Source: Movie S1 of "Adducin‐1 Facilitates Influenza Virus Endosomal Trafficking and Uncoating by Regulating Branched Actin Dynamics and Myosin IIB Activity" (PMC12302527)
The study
The authors knock out ADD1, an actin-capping protein, in cultured cells with CRISPR/Cas9 and test whether and how this affects the early stages of influenza A virus infection, using labelled viruses and live imaging.

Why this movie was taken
To follow virus particles and early endosomes together in living cells. The cells are porcine kidney PK-15 cells expressing GFP-RAB5 (green, early endosome marker). Viruses (HuB/H1N1, MOI 50) carry quantum dots (QDs 605, red). Four conditions: top left, wild type without virus (WT-Control); top right, ADD1 knockout without virus (ADD1-KO-Control); bottom left, wild type with virus (WT-Virus); bottom right, ADD1 knockout with virus (ADD1-KO-Virus). Panels a to d, to the right of each, enlarge the boxed areas. Confocal imaging at 1 h post-infection, one frame every 5 s for about 5 min; the printed clock starts at 00:00:00. Scale bars 10 µm in the main panels.

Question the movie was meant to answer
Where are the virus particles relative to RAB5-positive endosomes, how do both move over these minutes, and does this differ between wild-type and ADD1-knockout cells?

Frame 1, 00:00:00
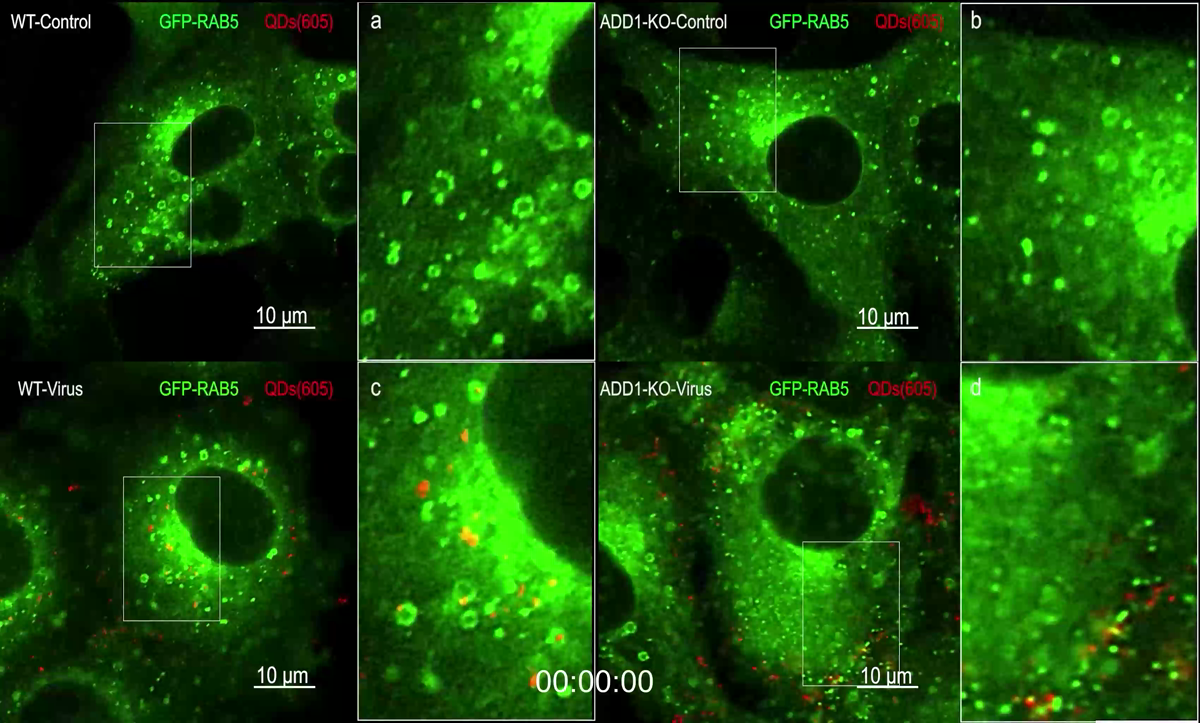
Influenza A virions bind sialylated surface receptors, enter by endocytosis and are delivered to early endosomes, where RAB5-GTP recruits the effectors for fusion and tethering. Cortical actin helps shape and release the new vesicles; dynein then typically carries them along microtubules toward the nucleus, where acidification later triggers viral fusion. ADD1 caps actin barbed ends and recruits spectrin to them beneath the membrane [PMC5976920], so its loss could trap virus at the cortex or slow the inward handover.

Both uninfected cells hold RAB5 endosomes, as small puncta and as larger ring-shaped vesicles whose membrane carries the marker around an unlabelled lumen, plus a dense juxtanuclear pool. Knockout therefore does not abolish early endosomes, although rings look larger and more numerous in this wild-type cell.

One hour into infection, the wild-type cell has already brought many virions inward: about half of the distinct QD spots in its field lie within 16 µm of the nuclear centre, beside the nucleus, in the RAB5-rich pool, and on or inside individual rings. The rest lie at cell margins, so entry is not complete here either. In the knockout cell, almost no distinct QD spot comes that close; virions cluster in the periphery, some overlapping small RAB5 puncta, so at least some probably reach early endosomes. This fits stalled inward transport, but one cell per condition and a single time point cannot separate that from slower uptake or uneven binding.

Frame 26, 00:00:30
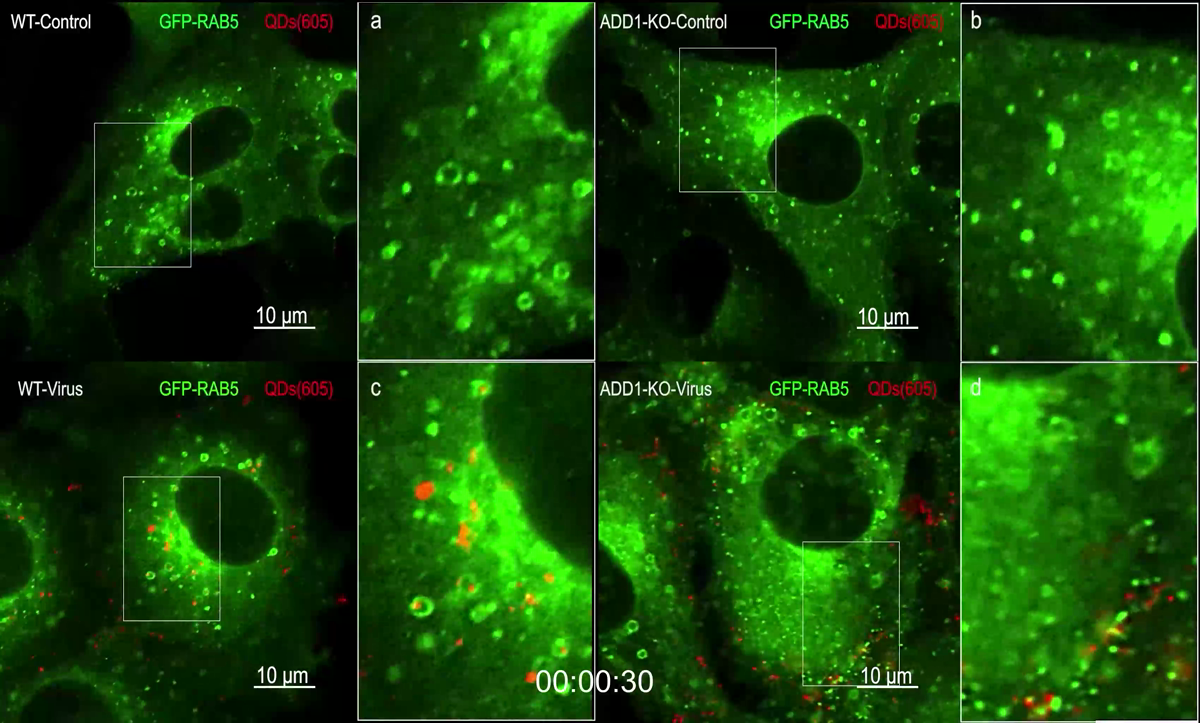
In the uninfected cells of both genotypes and in the infected wild-type cell, RAB5 endosomes are being actively rearranged, whereas the periphery of the infected ADD1-knockout cell hardly moves. Over 30 s the rings of the uninfected wild-type cell change neighbours, some leaving the focal plane and others crowding together, consistent with microtubule motors pulling on them. The uninfected knockout cell's puncta shift as much: in each cell only about a third of endosome positions are still occupied after 30 s.

In the infected wild-type cell, one ring keeps a virion signal on its rim throughout. Such persistent association is better evidence of shared carriage than a single overlap, although confocal resolution cannot place the virion inside the membrane. Beside the nucleus, additional QD spots appear and form a short string along the RAB5-rich pool, through small local movements or entry into focus. The largest QD cluster nearby stays put, so not all virus here is being transported.

In the infected knockout cell, the peripheral virus clusters keep nearly the same arrangement, and so do most of the RAB5 puncta among them. The whole local layer is still, virus and endosomes alike, which suggests trapping or tethering near the cortex or the adherent surface more than virus that has merely missed moving endosomes. Thirty seconds is too short to exclude occasional transport.

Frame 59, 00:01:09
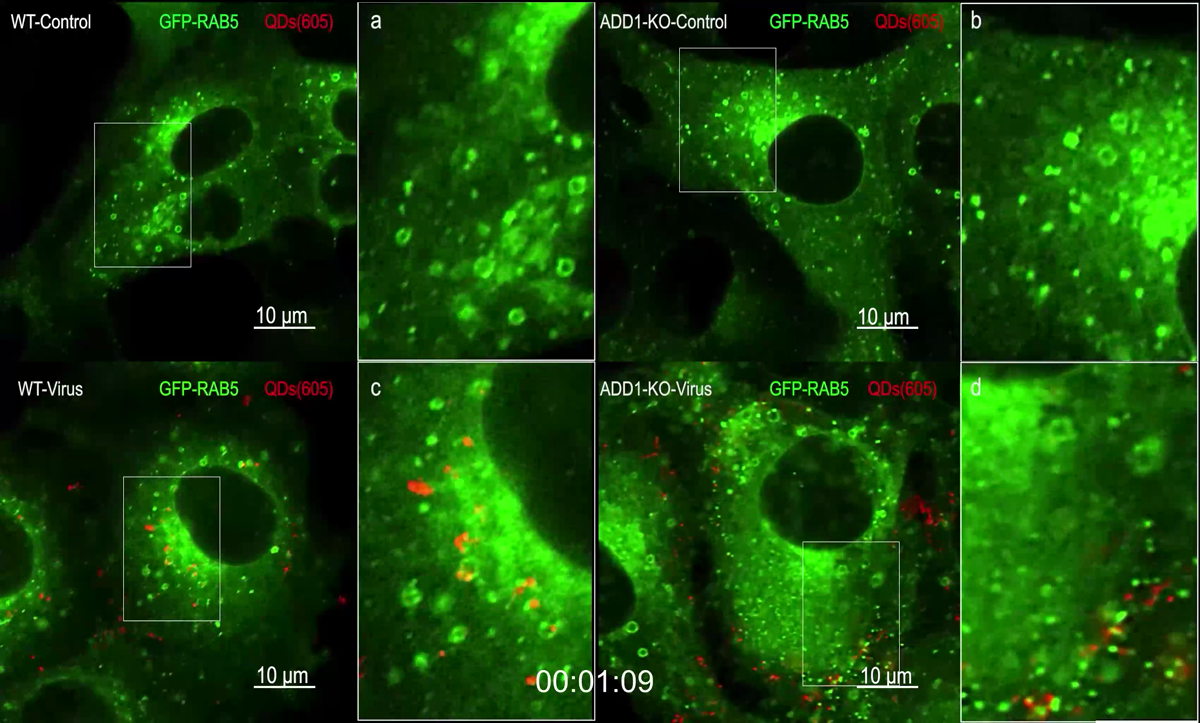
The infected wild-type cell now shows a RAB5 ring carrying several virions. It comes into view by about 50 s just below the juxtanuclear QD cluster and still carries QD signal on its rim at 1:09. It could have arrived by motor transport, formed by fusion of virus-laden endosomes, or risen into focus; no inward track distinguishes these. The ring followed earlier keeps its virion until about a minute, then blurs and the QD signal is lost, more likely by defocus than by viral fusion. The large QD cluster changes outline but stays put.

In the infected knockout cell, peripheral virus clusters hold their arrangement, and the RAB5 puncta among them hold theirs: over the first minute spots of either kind that can be followed shift by a median of only about 0.1 µm, against 0.5 to 0.6 µm for virus and endosomes in the wild-type cell. Virus and puncta are therefore probably held in the same immobile layer; there is no moving pool of endosomes around the virus here for it to board.

The uninfected knockout cell shows more clear rings beside its RAB5 pool than at the start. This weakens my first impression of fewer rings: ADD1 loss does not freeze early endosomes generally.

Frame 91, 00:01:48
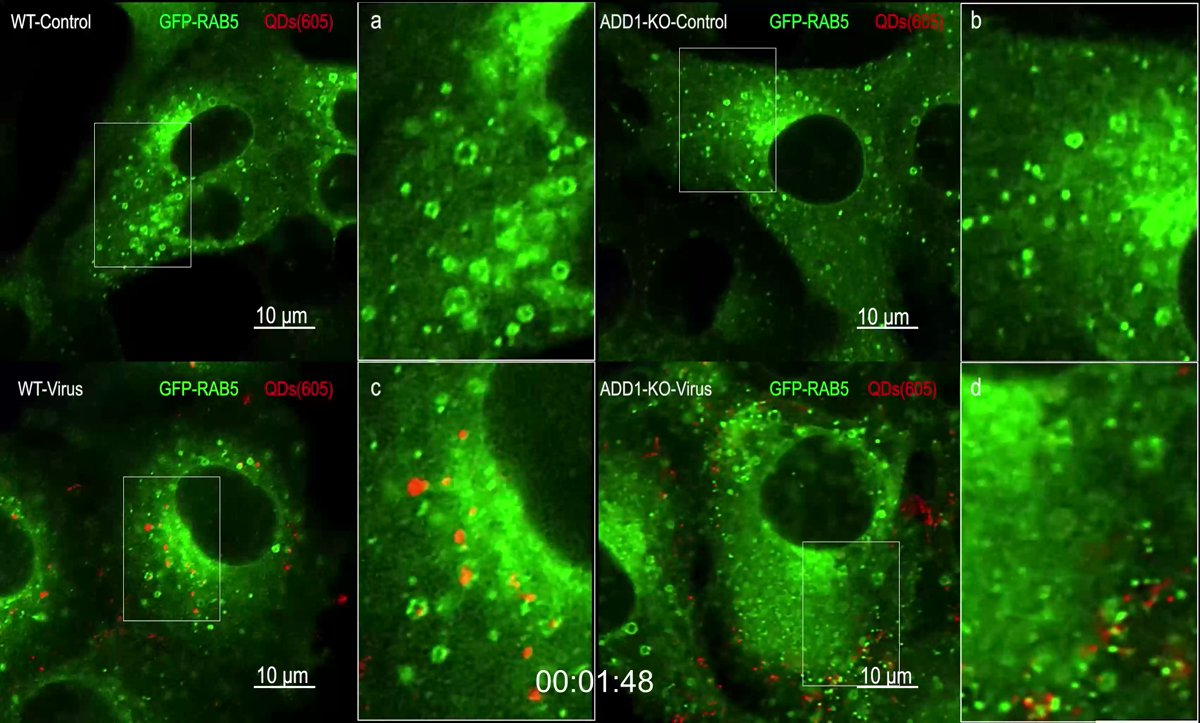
The wild-type cell keeps reorganising its endosomes, and its virus stays within the RAB5-rich region without being swept further inward. In the uninfected wild-type cell, a large RAB5 ring sharpens over about 20 s at nearly the place where a similar ring stood during the first minute before fading, so one endosome probably left the focal plane and came back; nothing requires a new ring built by fusion.

The infected wild-type cell gives the same lesson. The outer ring that blurred after a minute sharpens again by about 1:35 in almost the same place, and QD signal is back on it by about 1:45. The loss seen earlier was therefore probably defocus or rotation, not viral fusion, although a second virion cannot be excluded. QD spots beside the nucleus shift position and spacing, yet the string persists, so local shuffling dominates over directed runs. The multi-virion ring is now a compact QD-rich spot with little clear lumen; tilt, defocus or tighter virion packing could explain that. The large cluster rounds up but stays put.

In the infected knockout cell, the peripheral virus band keeps its layout with no inward run, strengthening the case for stalled transport there, but not saying whether the virions are internalised.

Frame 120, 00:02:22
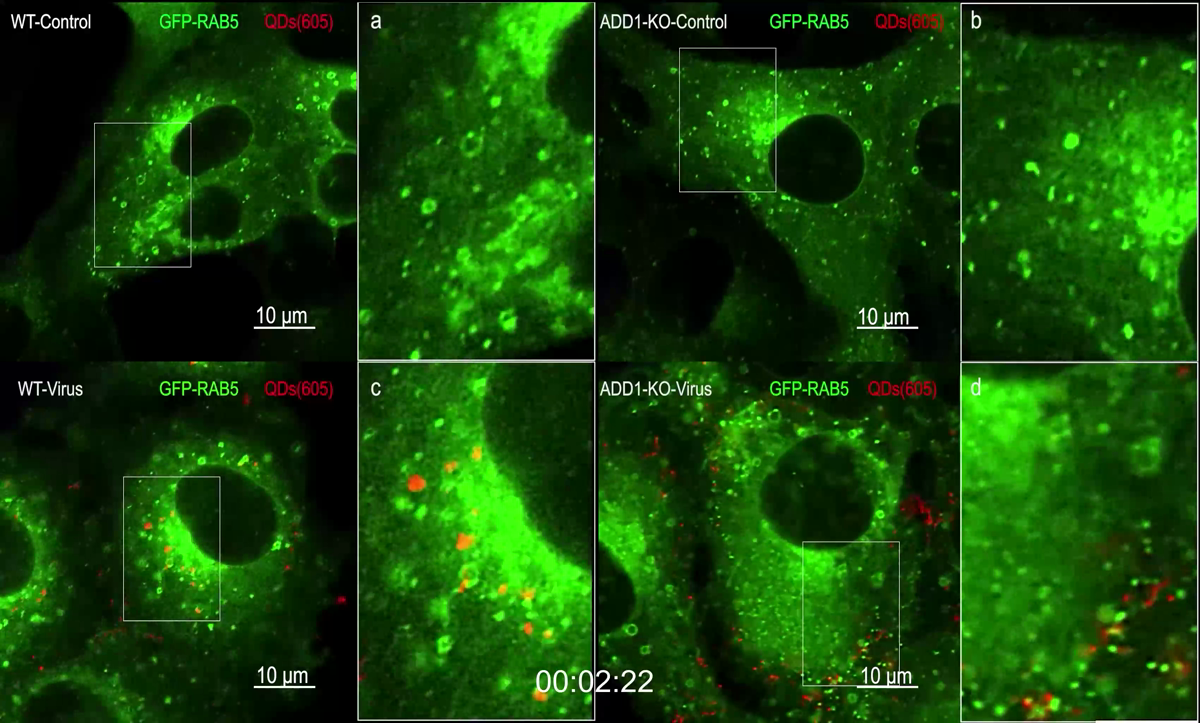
The wild-type cell moves a virus carrier back and forth beside its nucleus. A small QD spot inside the RAB5 pool, about 2 µm from the main mid-string carrier at 1:48, jumps about 1.3 µm toward it within one 5 s interval at about 2:08. It stays against the carrier for 10 to 15 s, but by 2:22 no partner is left there and a spot of similar strength is back near the starting place, some 1.5 µm away. A brief motor-driven excursion and return would explain this, with opposing motors or a tether reversing it; two different virions passing through focus could look alike. Either way the contact is transient and gives no evidence of fusion. The large QD cluster still stays put.

The compact QD-rich spot opens again into a RAB5 ring with QD signal on it, and between about 2:10 and 2:20 its QD spots extend in a short row beyond the ring. Changing tilt or focus explains its lost lumen better than tighter packing. The outer ring keeps QD signal near its rim until about 2:00, then blurs.

In the uninfected wild-type cell, distinct rings give way to an irregular RAB5 mass. Crowding or clustering is possible, but defocus probably contributes, so this is not evidence of endosome loss.

In the infected knockout cell, neither the peripheral virus band nor most RAB5 puncta within it move, again favouring tethering or trapping.

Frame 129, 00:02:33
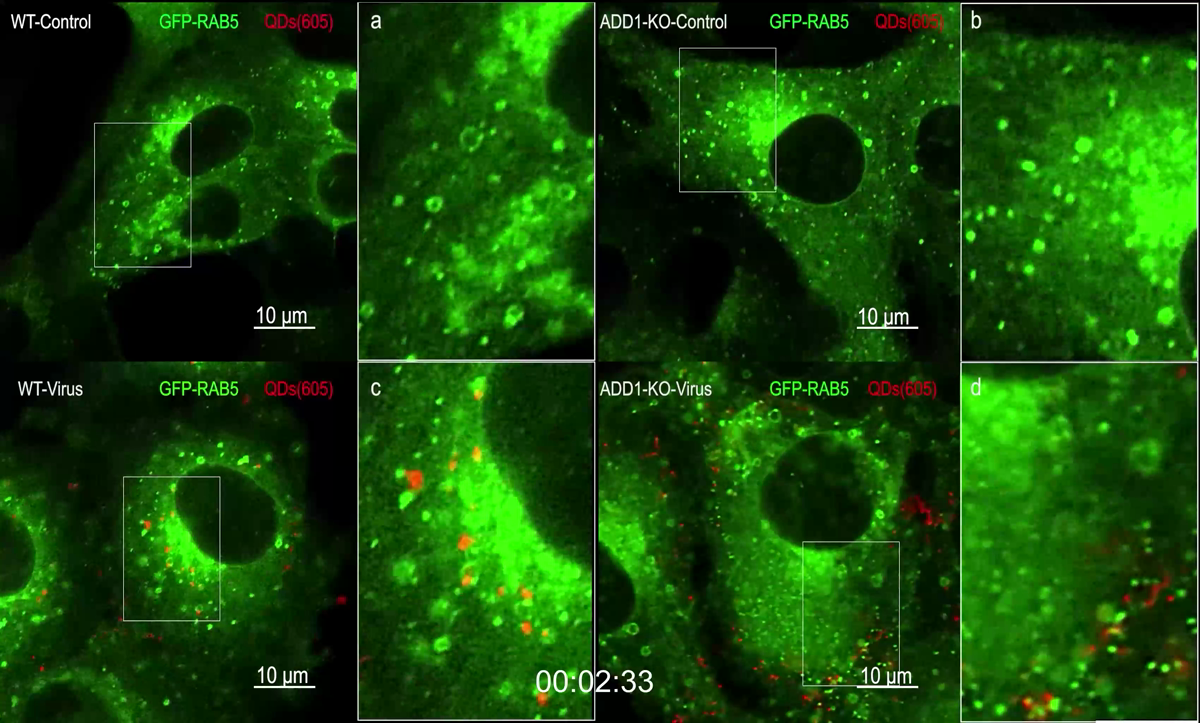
The uninfected knockout cell keeps remodelling its early endosomes. One RAB5 carrier peripheral to the dense pool holds a short, tail-like extension until about 2:31, then appears compact at 2:33. The cell could have retracted or severed a recycling tubule, but an adjoining vesicle turning or leaving focus would look similar. Small puncta shift around it, supporting my earlier view that ADD1 loss does not freeze endosomes generally. The pool also brightens along with the whole cell, so focus probably explains it better than new RAB5 recruitment.

In the infected wild-type cell, the juxtanuclear string keeps its order with only small shifts, and the small spot that had touched the mid-string carrier stays back inside the pool, so that contact is not resumed. A RAB5 structure becomes distinct against the stationary QD cluster from about 2:28, suggesting contact with an early endosome, though not fusion.

In the infected knockout cell, the peripheral virus band holds its layout, and a RAB5 ring on the nuclear side of it stays in place without QD signal. Over 11 s this adds little to the case for stalled transport.

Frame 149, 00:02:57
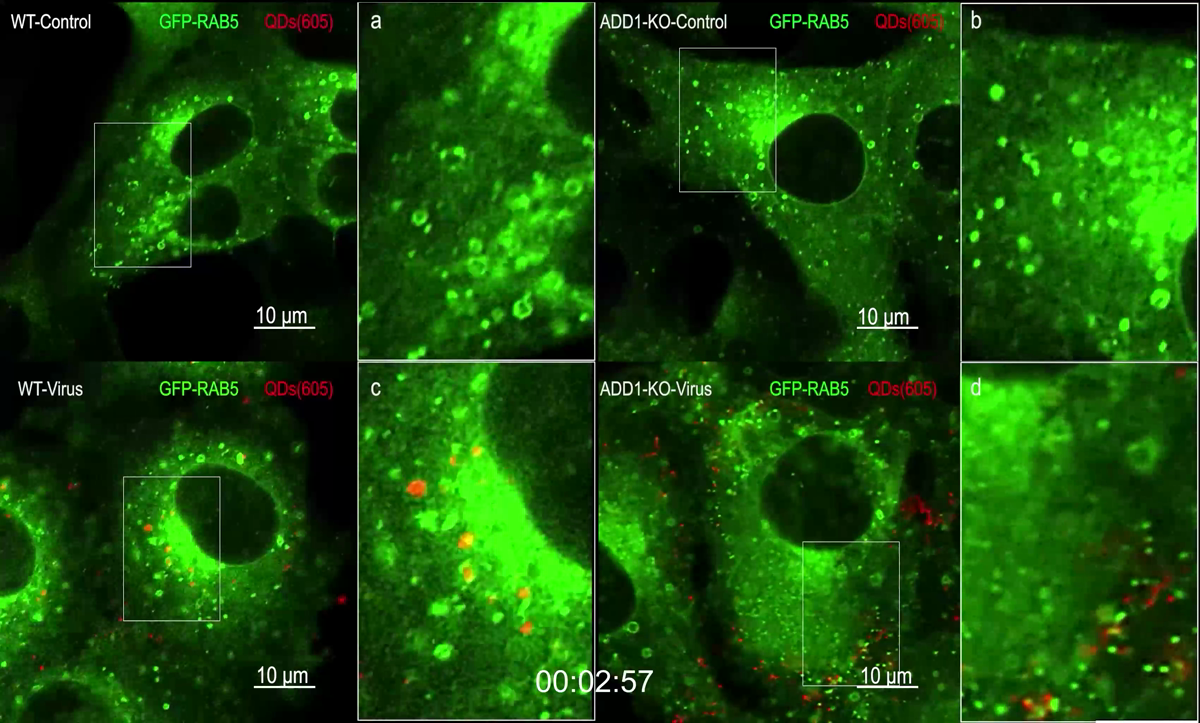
The infected wild-type cell moves an early endosome away from the stationary QD cluster without taking the cluster along. The RAB5 structure touching it at 2:33 meets a neighbouring RAB5 endosome by about 2:40 and shifts roughly 2 µm toward the juxtanuclear pool by about 2:54, becoming larger and multi-lobed, probably as motors pull it among other endosomes that may be tethering or fusing. The contact I noted earlier was therefore transient and did not lead to visible cargo pickup.

The mid-string carrier and the virion-rich endosome below it stay about 2 µm apart. The upper one now overlaps RAB5 more strongly, although brightening of the whole pool makes focus or background overlap as likely as RAB5 recruitment. QD signal fades from the string's upper end while RAB5 remains there, probably by defocus.

In the uninfected wild-type cell, distinct rings re-emerge from the irregular mass, supporting defocus over clustering. The infected knockout cell's peripheral band keeps its layout, with most RAB5 puncta inside it still in place, so there is no visible inward transport of virus or of these endosomes.

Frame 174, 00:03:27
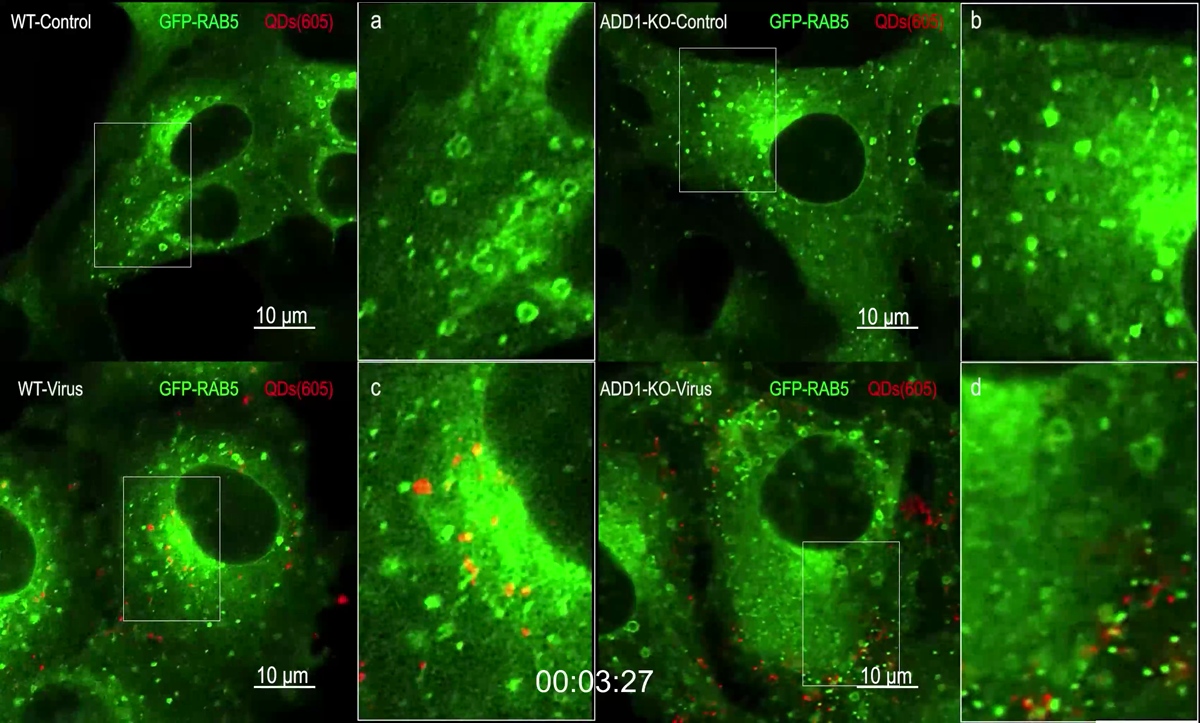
The infected wild-type cell keeps shuffling virus-carrying endosomes along its juxtanuclear pool. The virion-rich carrier below the mid-string one opens into a clear RAB5 ring with QD signal on its rim by about 3:02, then looks compact again by 3:12. This supports virus riding with an early endosome whose tilt or focus changes. It remains 2 to 2.5 µm from its upper neighbour, so these two have not merged. Lower in the string, another QD spot closes to about half its former distance from its neighbour, mainly after 3:18, probably by a short motor-driven step.

QD spots return at the string's upper end, supporting my defocus reading of their earlier fading. A RAB5 punctum now sits beside the stationary QD cluster, which again is not carried off.

In the infected knockout cell, a second RAB5 ring on the nuclear side of the virus band regains a clear rim, without evident QD signal, while the band keeps its layout: larger endosomes are present between virus and nucleus, but no inward virus delivery is seen.

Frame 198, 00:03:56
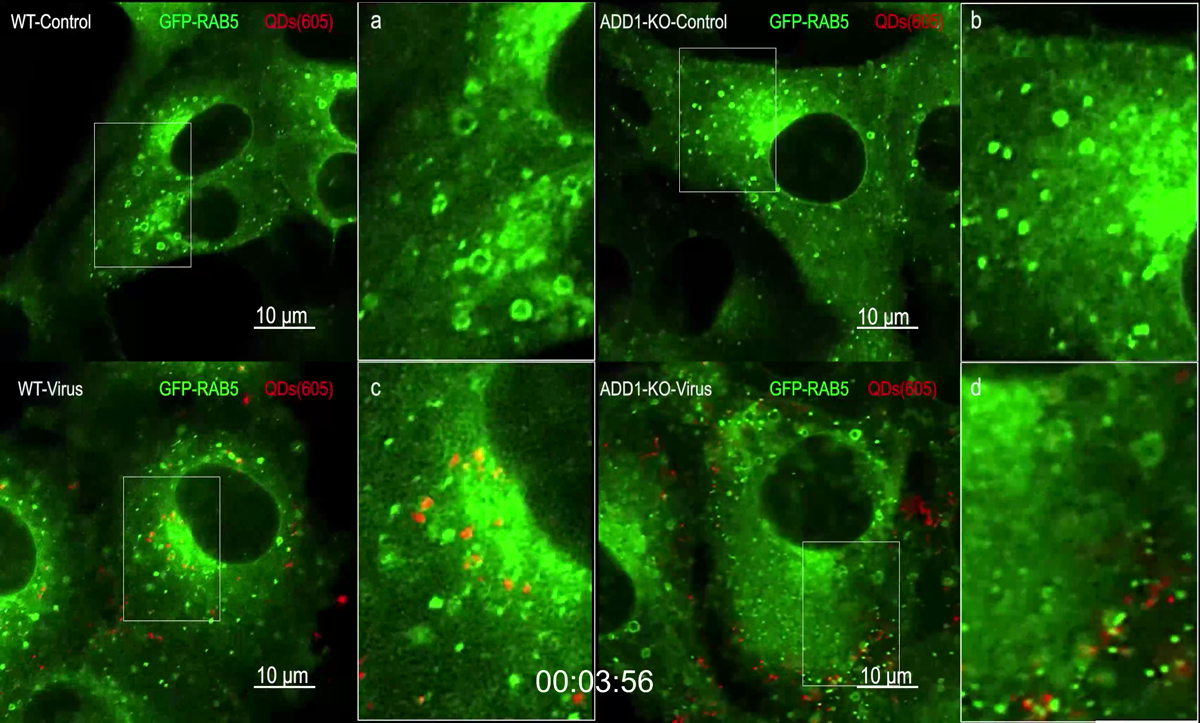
The infected wild-type cell now moves and remodels the QD cluster that had stayed put. From about 3:37 the cluster becomes smaller and elongated, and by 3:56 it is two spots about 1.2 µm apart. Both have travelled the same way, roughly parallel to the nuclear rim: the midpoint of the pair lies about 1.7 µm from the old centre. Neighbouring carriers that are still linked and pulled along together fit this better than carriers simply hauled apart, although rotation or a focus change could also resolve two spots that were always there. My "stationary" label therefore holds only for the first three and a half minutes. Additional QD spots appear between it and the string and at the string's upper end, without a traceable inward run.

In the uninfected knockout cell, one RAB5 punctum looks elongated at about 3:37, then appears as two puncta about 1 µm apart that stay paired. Fission is possible, as is a neighbour entering focus; either way, its endosomes remain dynamic.

The infected knockout cell's peripheral virus band keeps its layout while nearby RAB5 rings soften, probably by defocus. Still no inward delivery is visible.

